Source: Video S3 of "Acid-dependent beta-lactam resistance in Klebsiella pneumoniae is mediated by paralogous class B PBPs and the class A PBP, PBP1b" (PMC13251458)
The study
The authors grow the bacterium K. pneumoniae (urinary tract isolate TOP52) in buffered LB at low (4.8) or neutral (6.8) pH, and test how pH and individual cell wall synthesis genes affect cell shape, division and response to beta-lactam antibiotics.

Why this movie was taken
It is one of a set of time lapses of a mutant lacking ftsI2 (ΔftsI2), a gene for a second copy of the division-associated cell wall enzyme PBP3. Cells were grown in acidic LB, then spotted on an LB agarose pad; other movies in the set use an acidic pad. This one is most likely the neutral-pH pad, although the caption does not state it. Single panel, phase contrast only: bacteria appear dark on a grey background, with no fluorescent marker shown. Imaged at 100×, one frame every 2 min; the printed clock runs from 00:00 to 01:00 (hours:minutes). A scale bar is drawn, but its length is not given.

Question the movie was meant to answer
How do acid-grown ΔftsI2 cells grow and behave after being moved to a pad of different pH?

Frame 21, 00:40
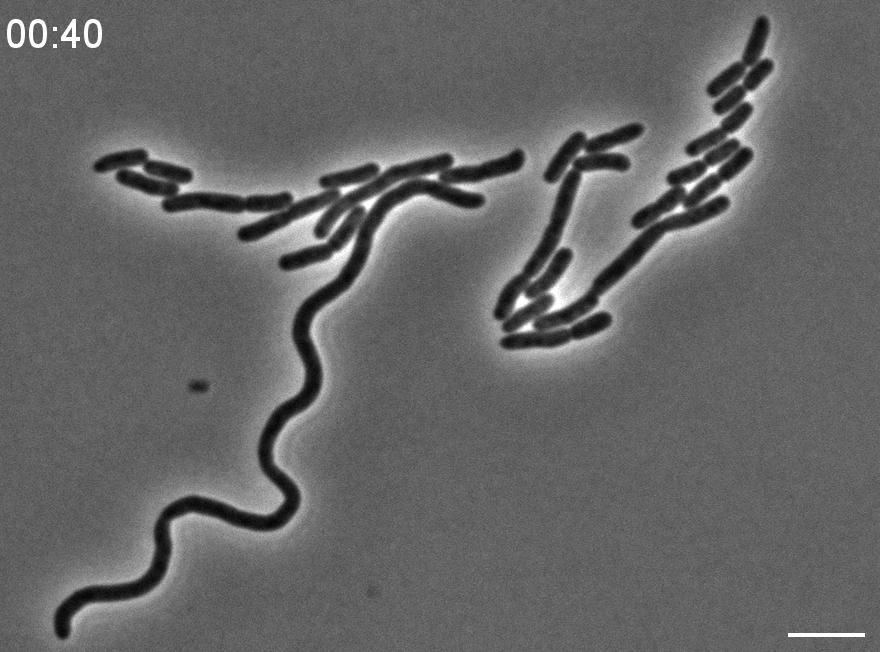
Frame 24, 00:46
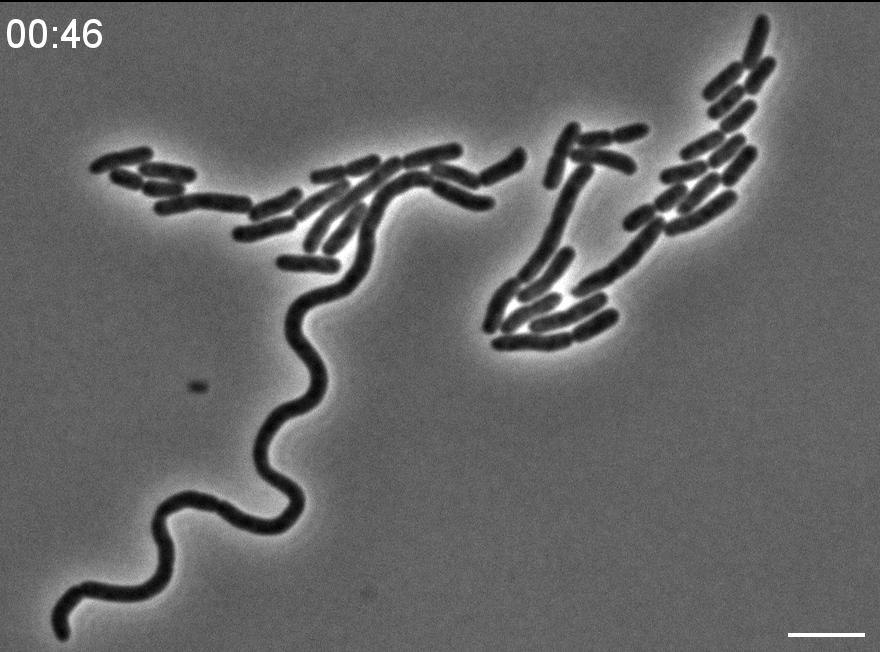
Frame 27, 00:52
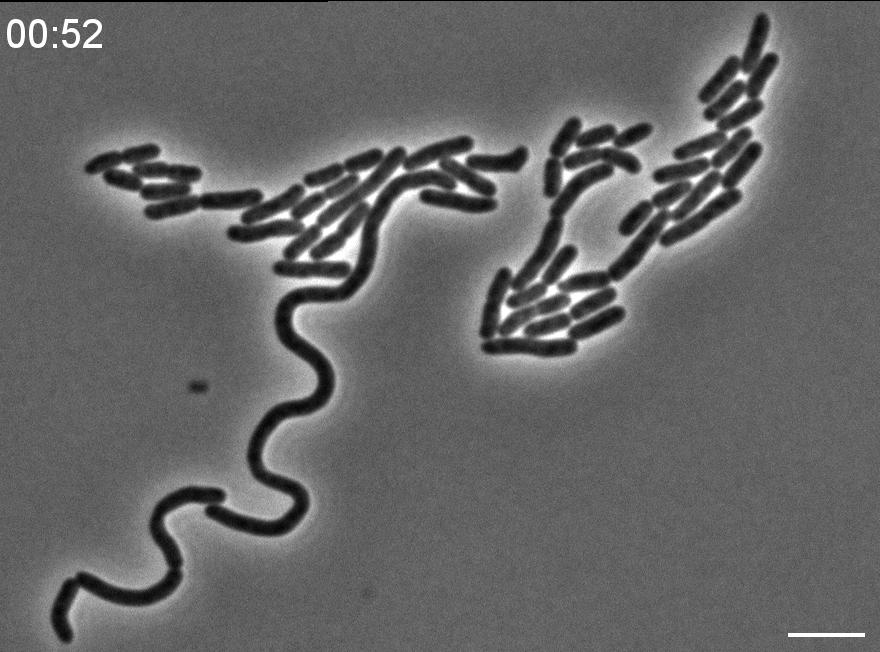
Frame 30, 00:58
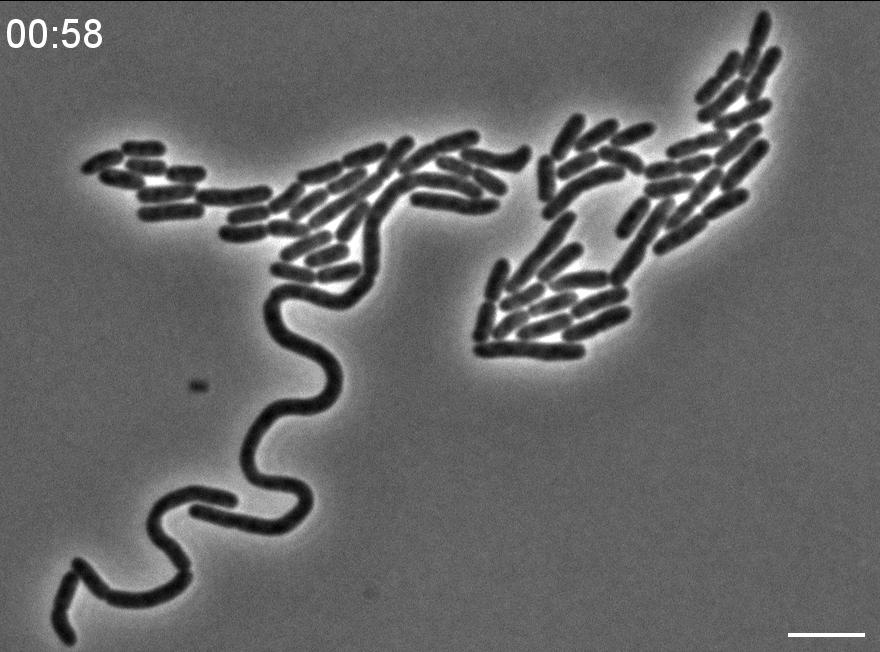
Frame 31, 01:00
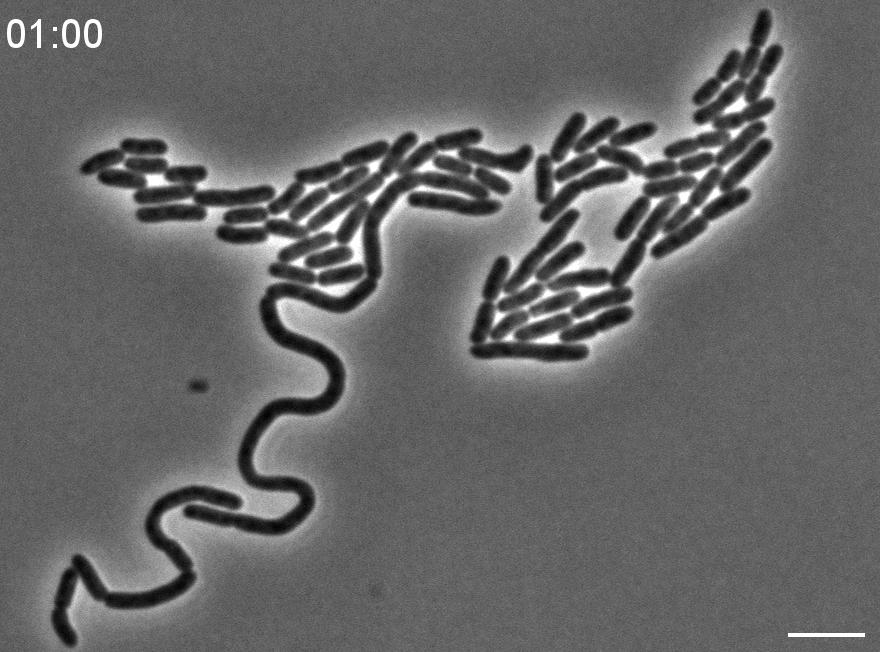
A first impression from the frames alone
Septa appear near both ends first while the middle of the same cytoplasm stays undivided. Seen: an upper end piece is marked off from 00:38 and slides free by 00:50. Several lower sites notch or part at 00:46-00:52. The middle stays smooth until corners appear at 00:58-01:00. The short filament's first cut was also off-centre, about a quarter from one pole. Established: filaments with several nucleoids can place rings between them, and Min oscillation can create several permissive zones. Inference: chromosomes nearest the ends may segregate first, or limiting division proteins may be captured there. This is a spatial pattern, separate from the late onset.

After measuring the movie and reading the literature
One long bacterium divides first in outer parts
After division-blocked Klebsiella filaments are moved to neutral pH, one of the three filaments that started unsegmented clearly cuts in its outer parts before its middle, but the three first cuts together lie no nearer the ends than chance, and end-biased division of recovering filaments is already known in E. coli.

What is missing comes first. Nothing in these movies marks DNA, FtsZ or Min, so the proposed causes are untested. No other movie can repeat the pattern: one is the acid pad, two are dye channels. Fig. S5, made from this movie, could not be displayed. The one test across filaments went against a rule: the first cuts of three initially unsegmented filaments lie on average a quarter of the length from the nearest end, just what chance gives.

Klebsiella lacking the PBP3 paralogue grow into filaments in acid and divide again on neutral pads; the supplement confirms this pad is pH 6.8. In the longest filament, 70.5 growing to 117 um, the reader's description largely holds. A cut near the upper end, at 0.93 of the length from the lower tip, is notched by 00:38. Septa at 0.296, 0.045 and 0.164 follow at 00:44-00:48. The pieces slide past one another, so these are real divisions. New notches between 0.30 and 0.93 come only at 00:58-01:00.

That is 1 of 3 filaments. The order is not tip-inward, since 0.296 narrows before 0.164, and four random sites would lie this near the ends in 7% of draws. The horizontal filament separates first at 0.57; the short one cuts at 0.25 and 0.75.

The middle also has structure. Broad necks at 0.22 and 0.465 are present from the first frame, keep their fractional positions and remain uncut. Across the movie 4 of 7 assessed broad necks stay uncut for as long as followed and 3 are unresolved. But all 3 sharp constrictions, in the right-hand cell, did finish, one having been as narrow as the uncut 0.22 neck. Old pinches are therefore not generally dead. Whether the broad ones are abandoned septa or only thin stretches is unknown.

The paper passages I read report restored division and a model in which ordinary PBP3 works at neutral pH, not septum order. The nearest paper I opened describes uropathogenic E. coli filaments on agarose, where about three quarters of first divisions fall away from midcell, mostly towards the poles, with several sites active together. What remains new is the species and the way division was blocked.

I conclude that the pattern is real in one filament, not shown to be general, and fits known filament recovery; chance order is not excluded. Many filaments with FtsZ and nucleoid labels, followed across the pH shift, would decide both the order and the fate of broad necks.

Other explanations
(1) Chance order among roughly equal sites, about 25% as the sole account: within the long filament p=0.07 and 0.054; across 3 filaments p=0.50. Not excluded. (2) Contact with neighbours sets the upper cut, under 10%: the upper end touches other cells, but the free lower tip also cuts early; contact may help set the horizontal filament's buckle and cut at 0.57. (3) Earlier chromosome segregation or protein capture at ends (the reader's causes): untested, neither supported nor excluded; they would act within the best explanation, so no separate share is given. (4) Halo or focus artefact: rejected for the cuts, because pieces slide past each other. (5) Inherited broad necks locally unfit for division: compatible with 0.22 and 0.465, but much of the late 0.5-0.7 stretch has no clear neck.

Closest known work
PMC9233674 (opened): uropathogenic E. coli filaments reverting to rods on LB agarose. About 75% of first divisions (FtsZ-labelled filaments) are away from midcell, predominantly towards the poles; DamX rings prefer about 1/4, 1/2, 3/4; multiple overlapping divisions. Same: multi-site, variable, end-biased recovery. Left as new: only the species and the cause of the block (acid plus loss of the PBP3 paralogue), in 1 of 3 filaments. PMC5061873 (opened): FtsZ-deprived E. coli filaments reactivate most or all potential septation sites; differs from the broad necks here, but those filaments were nonseptated. Abstracts only: PMC5736910 (Salmonella PBP3 paralogue), PMC9839882 (asymmetric division under antibiotics). Papers recalled on division-ring rules and successive asymmetric divisions were searched for and not found here, so not tested.

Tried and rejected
Rule across filaments: not supported (3 first cuts at chance). Tip-inward order: rejected. Featureless middle: rejected (two persistent necks). 'Old constrictions are inert' in general: rejected, 3 of 3 sharp ones completed. Halo as source of the cuts: rejected. Discarded measurements: horizontal 0.77 neck (contact), a frame 17 trace that left the filament (replaced), one short-filament trace that looped into a neighbour (S.mid frame 21). A step in threshold widths at frame 21, all sites together, is a focus or intensity change and was not interpreted.

